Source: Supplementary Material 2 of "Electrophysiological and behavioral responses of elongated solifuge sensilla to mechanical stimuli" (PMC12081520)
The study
The authors ask whether the very long, thin hairs (elongated sensilla) on the femur and tibia of the fourth walking legs of solifuges (camel spiders, family Eremobatidae) have a mechanosensory function. They use extracellular recording, filming of the hairs and behavioural tests, with low-frequency tones from a nearby speaker (air particle movement), puffs of breath (air pressure) and touch.

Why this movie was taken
It is a preliminary observation of solifuge sensilla of different lengths during an air particle movement stimulus, a 50 Hz tone at about 110 dB. It opens with a title card, followed by a single magnified colour view with no fluorescent marker. The animal is labelled only "Solifuge"; the species (Eremobates pallipes or an immature eremobatid), speaker distance, frame rate, scale and tone on/off times are not given for this clip.

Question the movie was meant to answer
Do any of the sensilla, short or long, move during the tone, and does the animal itself react?

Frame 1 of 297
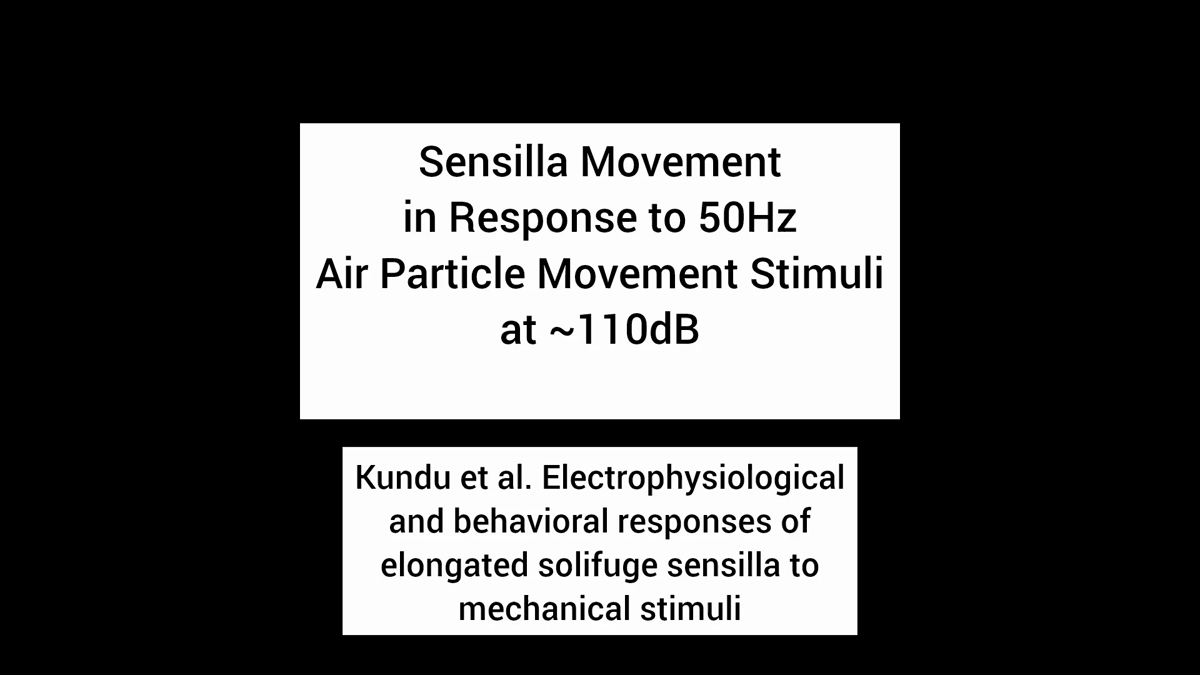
The system is the hair-bearing cuticle of a solifuge, where sensilla of different lengths may turn mechanical forces into nerve signals. In arachnid mechanosensory hairs generally, a hollow cuticular shaft sits in a flexible socket and acts as a lever. Deflecting it squeezes the dendrite tips of sensory neurons at its base, opening ion channels and triggering spikes that travel to the central nervous system.

What drives a hair depends on its length, mass and socket stiffness. In spiders and scorpions, very compliant trichobothria are swung by the viscous drag of moving air, whereas stiffer tactile hairs need contact. Solifuges lack trichobothria, so their very long, thin leg hairs are candidates for doing a similar job, or they may mainly extend the reach of touch. A 50 Hz tone moves air back and forth every 20 ms. Long shafts should reach beyond the slowed air next to the cuticle, but a stiff socket could still hold them in place. Shaft motion alone would not prove that the neurons fire.

The animal's state is not yet known: this frame is only the title card, naming the 50 Hz, roughly 110 dB stimulus, so neither sensilla nor any resting posture can be judged.

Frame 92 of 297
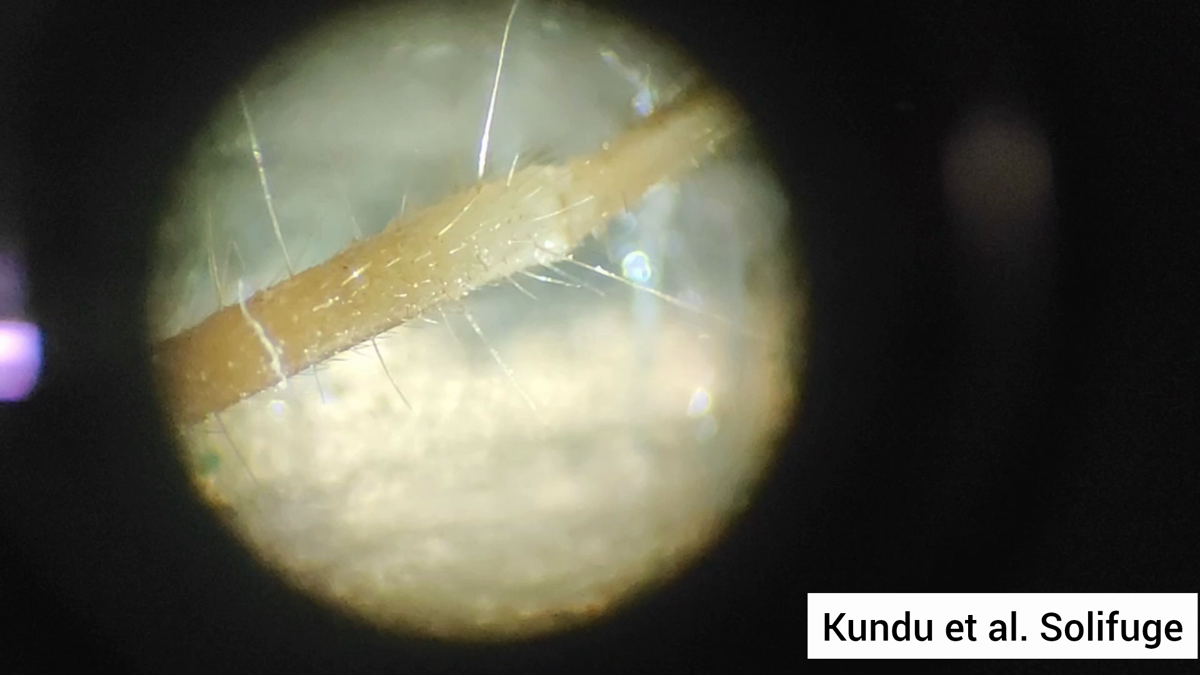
The solifuge's leg carries a graded set of mechanical levers. Short hairs lie close along the cuticle, while a few very thin sensilla stand steeply out from it, the longest exceeding the leg's own width. Short shafts would mostly sit in air slowed by the leg surface and report near contact. The long ones reach into freer air and also widen the zone in which the leg could detect an object by touch. More hairs project beside the paler, probably flexible region where one segment narrows into the next, likely a joint, where they could meet the ground or obstacles as the leg moves.

No response can be judged yet, because this is the first view of the animal and the tone's timing is unknown. The long shafts look like single, fairly crisp lines, giving no hint of large swinging, but a short exposure could freeze a 50 Hz oscillation. This leg posture is now the baseline for later movement.

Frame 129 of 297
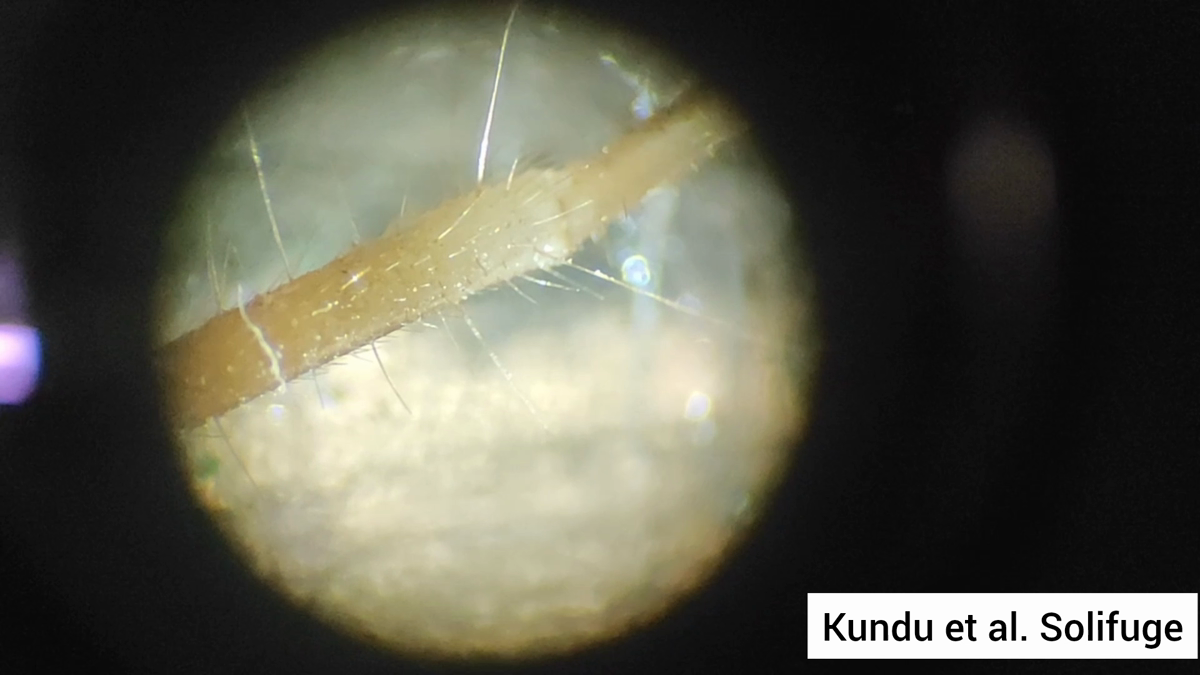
The solifuge holds its leg still, and neither short nor long sensilla visibly bend or swing. Each long shaft keeps its angle to the cuticle, and the joint region keeps its bend; the only shift is shared by the leg and the whole view, so it comes from the optics. There is therefore no sign of a sustained deflection, as a steady air current might cause, or of leg withdrawal.

If the tone is on, this stillness fits sockets too stiff for air drag to turn the shafts far, unlike the compliant trichobothria of spiders. If it is off, this is simply the resting state. Very small oscillations also remain possible: a frame rate that divides evenly into 50 Hz would catch a shaft at the same phase each time, although large swings should blur it unless exposures were short. The sensory neurons could still respond to movements too small to see here, and a calm leg does not show they are silent.

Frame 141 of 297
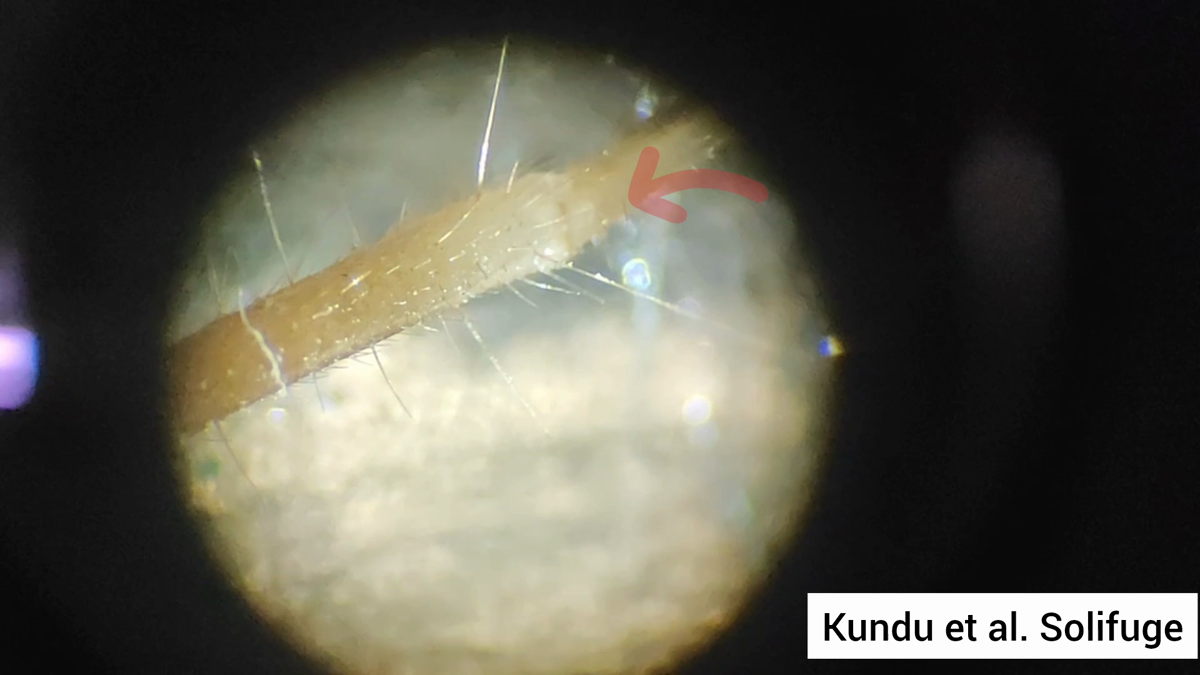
One sensillum has just begun to vibrate. It is a fairly short hair, shorter than the leg is wide, that lies low over the pale joint and points toward the narrower segment. Up to frame 139 its shaft is one crisp line; from frame 140 its outer part smears across its resting line while its base stays put. That is what a shaft turning at or near its socket would show, since the swing grows toward the tip.

The authors' arrow appears a few frames earlier, at frame 136, with its head just beyond this hair's tip, so they probably mean us to watch it. The tone has probably just started, and moving air is the likely drive. The hair's neighbours and the long sensilla hold their angles, and the joint does not bend as the hair starts. That separates passive hair motion from an act of the animal: the leg has not moved the hair, and the leg itself gives no startle or withdrawal. The long upper hairs appear shorter only because the edge of the optical view cuts across them.

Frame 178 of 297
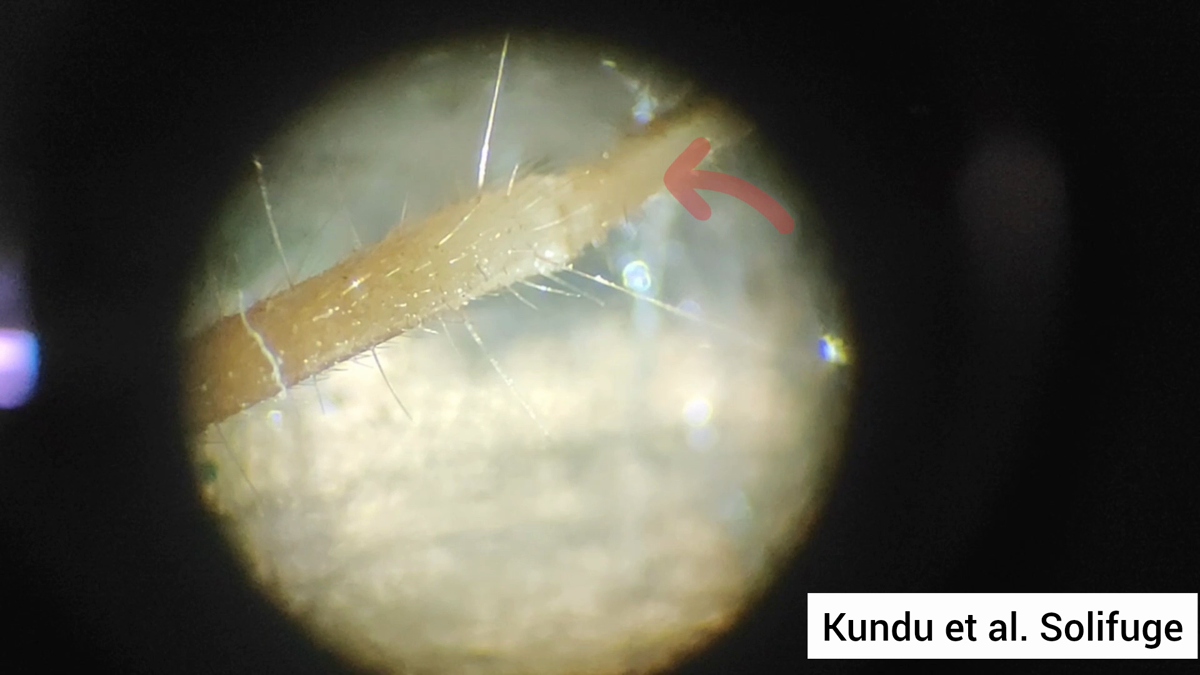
The short hair over the joint keeps vibrating while the rest of the solifuge's leg stays still. Its outer shaft is crisp in some frames and smeared or doubled in others, as if caught at both ends of its swing. At its widest the swing is about a tenth of the hair's visible length, or roughly 6° in the plane of view. The pattern repeats about every three frames. If the clip runs near 30 frames per second, a 50 Hz vibration sampled that slowly would look just like this, so the hair is probably following the tone cycle by cycle.

The still hairs are the useful comparison. Shaking of the whole leg or of the microscope would shift neighbouring hairs and cuticle too, yet these hold their places beside the moving shaft. The long sensillum beside the joint and the visible part of the steep upper shaft show no matching rhythm, although longer levers should catch more moving air. Length alone therefore does not decide which hair moves; this hair probably has a more compliant socket.

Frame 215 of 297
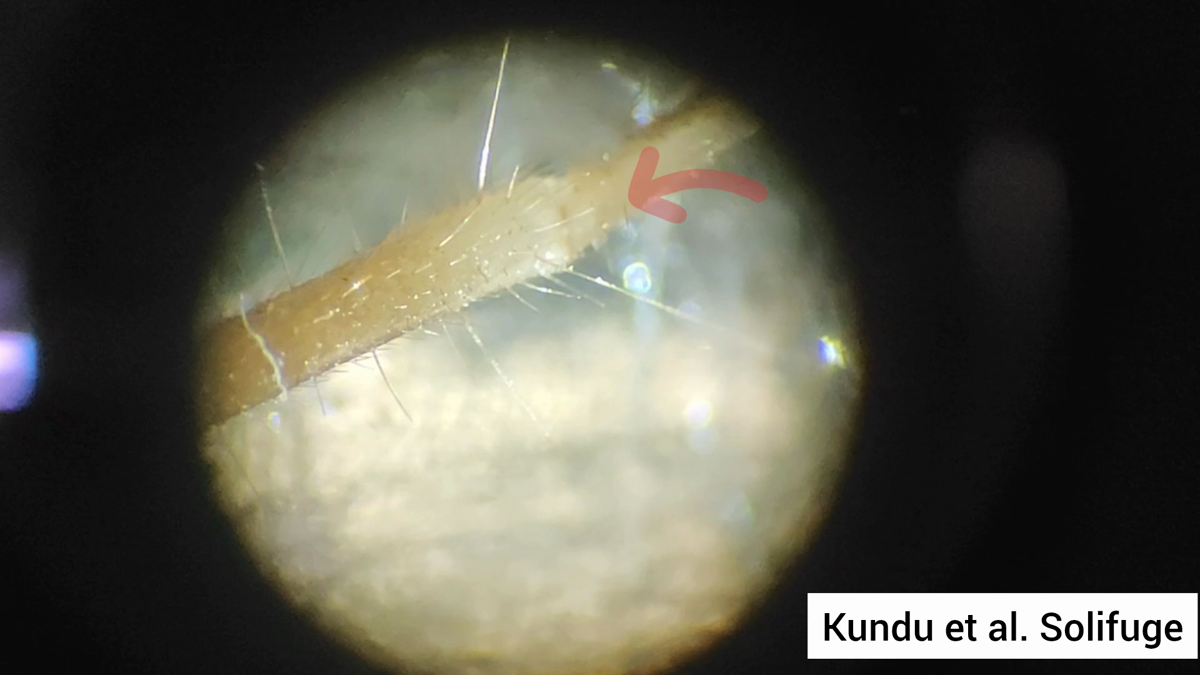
The same short hair goes on vibrating with about the same swing as before, while the steep upper shaft, the wavy hair and the other short hairs keep their angles. The motion has now lasted through most of the arrow's display without fading, which fits a shaft driven continuously by the air. It says nothing about adaptation in the neurons below: mechanosensory cells can fire less even while their hair keeps moving.

The hair swings to both sides of its resting line and is not pushed one way, so the force on it alternates, as it does in sound; a steady current would hold it over to one side. The long sensilla remain still, but that need not mean rigid sockets. In the authors' companion clips, forceful breath turns a long sensillum beside such a joint by about 20–25° and it swings back afterward. The tone's air movement is probably too weak, or reverses too quickly, to turn these long hairs visibly. The leg neither withdraws nor extends.

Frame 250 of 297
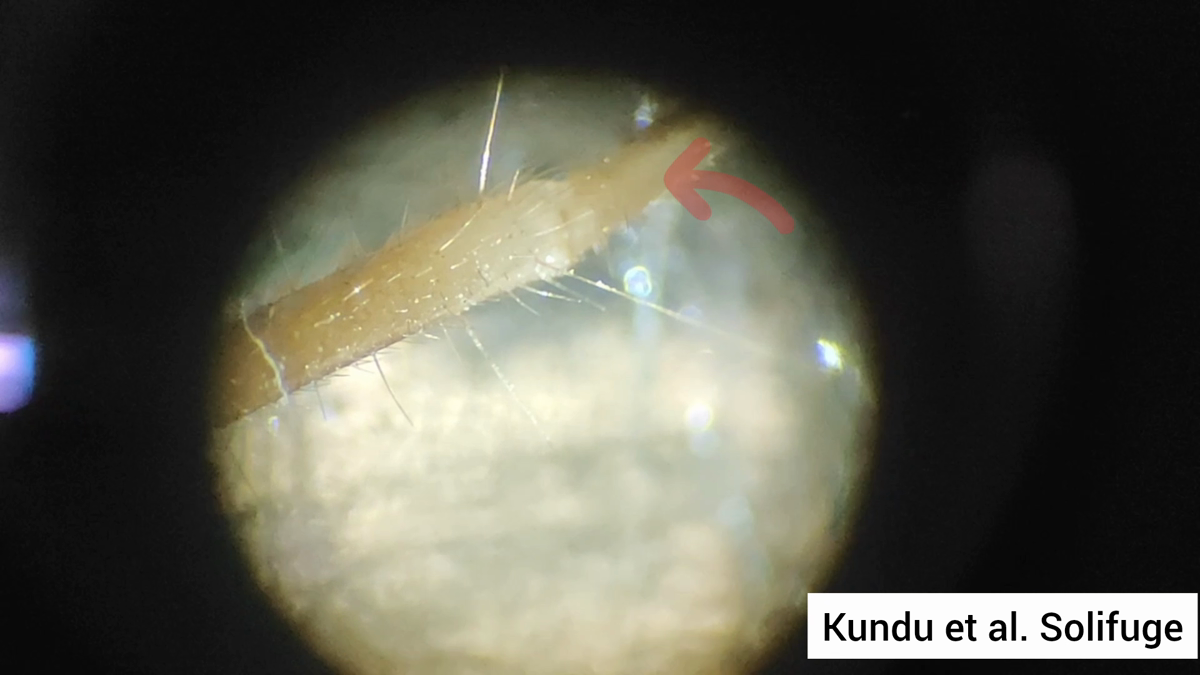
The short hair over the joint still vibrates, with its outer part doubled in frame 249 and closer to a single line in frame 250. The long sensilla and the joint hold still; the upper hairs lose their outer ends only at the edge of the optical view.

How far the air itself moves matters here. For a simple travelling sound wave, 50 Hz at 110 dB shifts air back and forth by roughly a tenth of a millimetre in all, and probably more close to a speaker. The clip has no scale, but if this hair is about a millimetre long, a swing of a tenth of its length would nearly match that air movement. It could then be a good follower of the air, which a stiff tactile hair would not be. For a much longer hair, the same tip movement would mean a smaller angle and be harder to see. Yet where the long shafts stay in view they show no rhythm like the short hair's, so they are following the air much less closely.

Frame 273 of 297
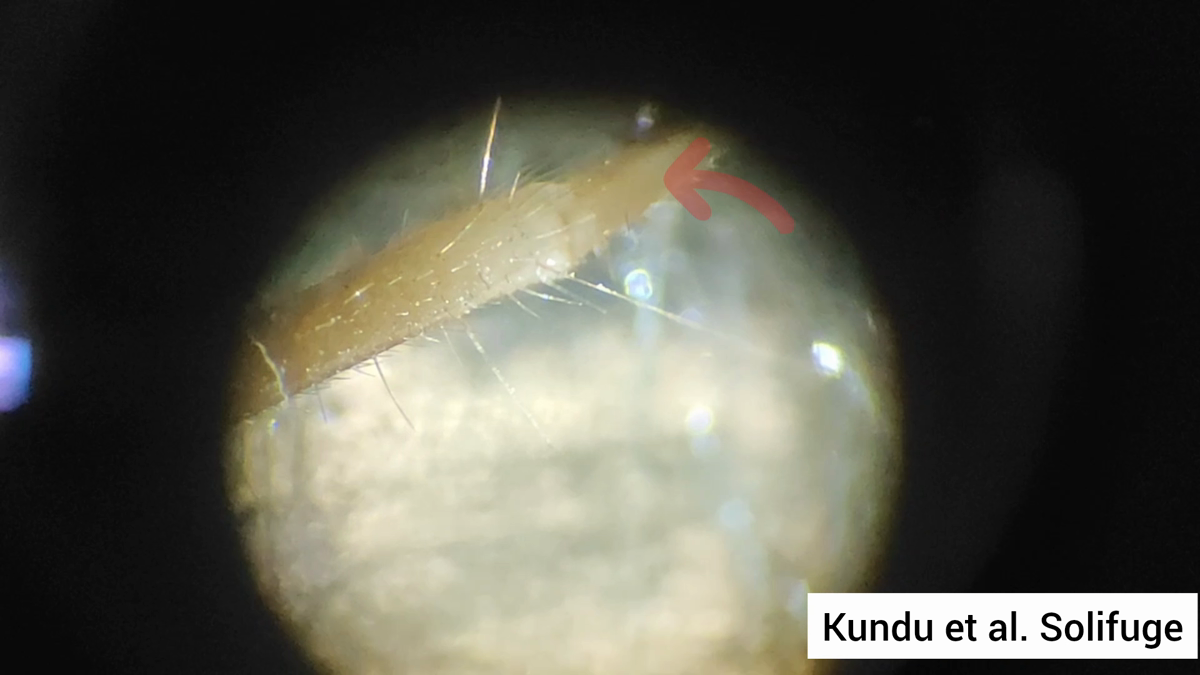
The short hair continues to swing, and its doubled tip is clear in frame 272, but the solifuge does not move its leg. The joint keeps its bend, and the other sensilla keep their angles; the upper shaft and wavy hair look shorter only because the edge of the optical view cuts them off.

The steady joint says something about the motor side. Solifuges are thought to extend some leg joints, including patella–tibia and tibia–tarsus, without extensor muscles, probably through elastic cuticle [PMC13598734]. Holding a bend therefore means flexor muscle and springy cuticle are in balance, or the leg is simply held. That balance has not shifted visibly since before the hair began to vibrate. If the hair's neurons are responding, their signals do not visibly drive this leg's muscles. The animal could also be restrained or inactive, so the missing reaction does not show that the vibration goes unnoticed.

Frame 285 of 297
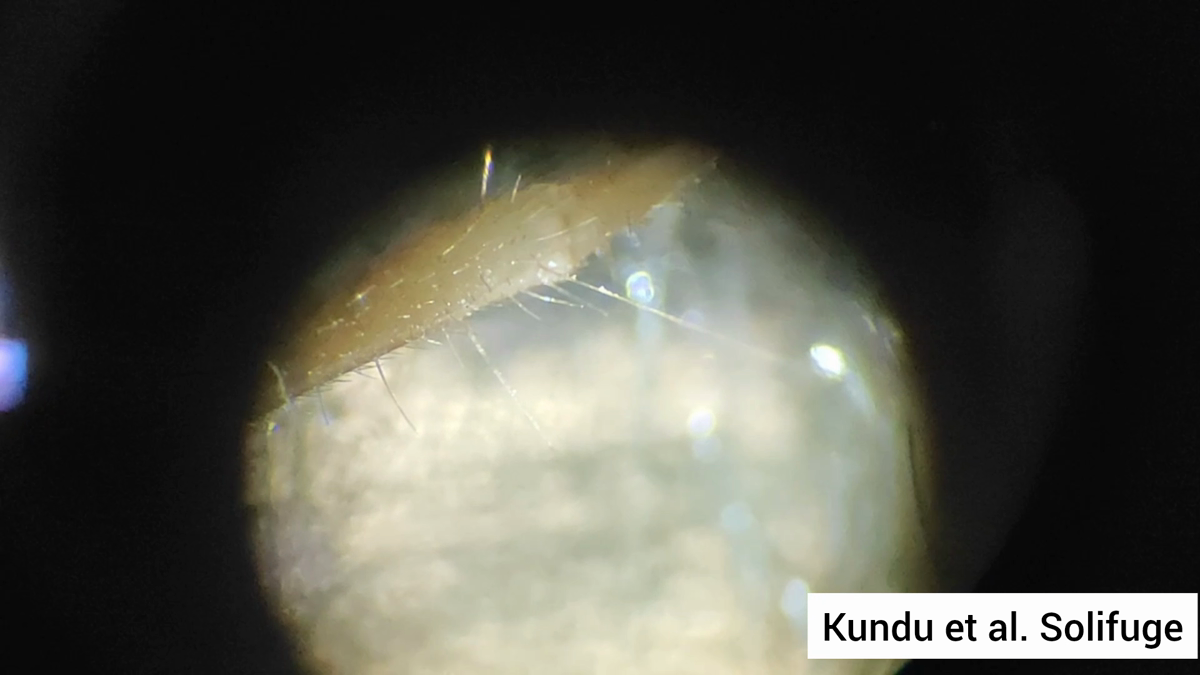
The short hair over the joint is still vibrating, even after the authors' arrow disappears at frame 284. Its outer shaft is smeared in that frame and crisp in frame 285, the same alternation as before, so the drive has not yet ended. The long hair beside the joint and the hairs below the leg keep their angles. The upper shaft is increasingly cut off by the edge of the optical view and can no longer be judged well.

Hair direction could affect which shafts respond. Air moving along a shaft exerts little turning force, whereas air moving across it exerts the most. The vibrating hair lies nearly along the leg, but several still hairs point other ways, and at least some short neighbours lie almost parallel to it without moving. Orientation alone is therefore an unlikely explanation; a difference in socket compliance or hair type is more probable. Swings toward or away from the viewer would be harder to see.

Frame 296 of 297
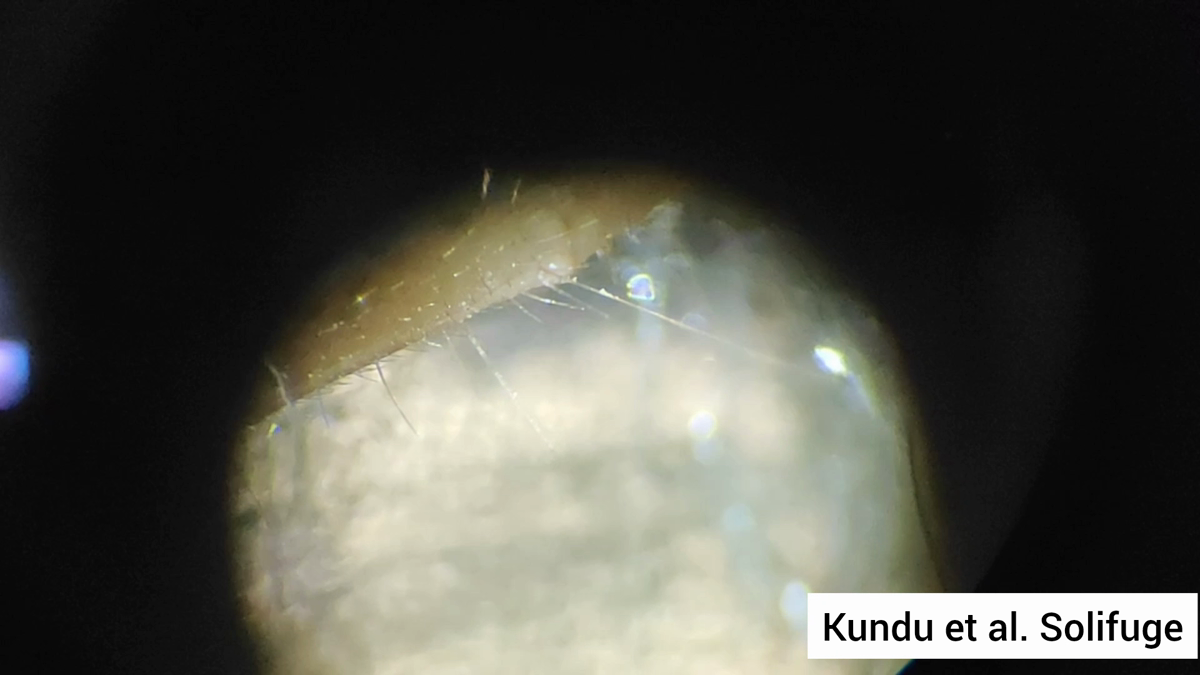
The short hair has stopped vibrating. It is still smeared in frame 286, then becomes one crisp line from frame 287 and stays at rest to the end. The tone probably ended here. The halt takes about a single frame, so the hair does not visibly ring on as a weakly damped spring would; its socket, or the air's drag, probably damps it strongly. It settles close to its original line, which fits an elastic socket returning the shaft to rest.

For the movie's question, then, at least one short sensillum moves and the long ones do not visibly follow. The hair's rest before frame 140 and again now ties its movement to a stimulus with a clear start and stop. The leg itself shows no reaction at either change. A moving shaft is suited to exciting the neurons below it, but only recordings from this hair would show that they fire. The upper shaft and far segment are now too cut off by the edge of the optical view to judge.

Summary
Solifuge leg hairs are mechanical levers. In arachnid mechanosensory hairs generally, turning a shaft in its socket deforms sensory dendrites and can trigger spikes. The leg is first seen at frame 92, with all its hairs still. At frame 140 one fairly short hair lying over the joint begins to vibrate, and it continues to frame 286, then stops and rests from frame 287 to the end. It swings through roughly 6° at its widest and repeats about every three frames, which is how a 50 Hz vibration would look if the clip runs near 30 frames per second. The long sensilla and neighbouring short hairs show no such motion, so the whole leg is not shaking. Moving air is the probable drive and a compliant socket the probable reason this hair follows it. The joint keeps its bend, so this leg shows no reaction. Neural activity was not measured.

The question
Yes, at least one short sensillum moves, very probably with the tone. No long sensillum visibly moves and the leg does not react. The still periods before frame 140 and after frame 286 serve as the comparison, and the authors' arrow, shown from frame 136 to 283, points to the region of this hair. The tone's timing is not stated, so its start and end are inferred from the hair. Long hairs cut off by the edge of the optical view, or swinging toward the viewer, could hide small movements. The long hairs are not simply rigid: in the companion clips, forceful breath turns one by about 20–25°. The rest of the animal is unseen, so a whole-body reaction cannot be judged.

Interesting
1. A short hair follows the tone while much longer ones do not (frames 140–286). Longer levers should catch more air, so this hair may have a softer socket and be a distinct class of sensillum; a damaged, loose socket is also possible. The difference in movement is clear, but its cause is a guess. Measuring socket stiffness, electron microscopy of this hair's base, and the same hair on other legs and animals would separate these.

2. The hair stops within about one frame (frames 286–287). It is probably strongly damped, which would let it track rapid changes in air movement. I am confident of the abrupt stop, but not of the damping, because the tone's end was not recorded. High-speed filming with a marked tone, at several frequencies, would show its tuning and ringing.

3. The long hairs respond to breath in the companion clips but not visibly to this tone. They might report strong airflow or touch while the short hair reports faint air vibration. This division of labour is speculative. Recording from both hair types during tones, puffs and touch would test it.

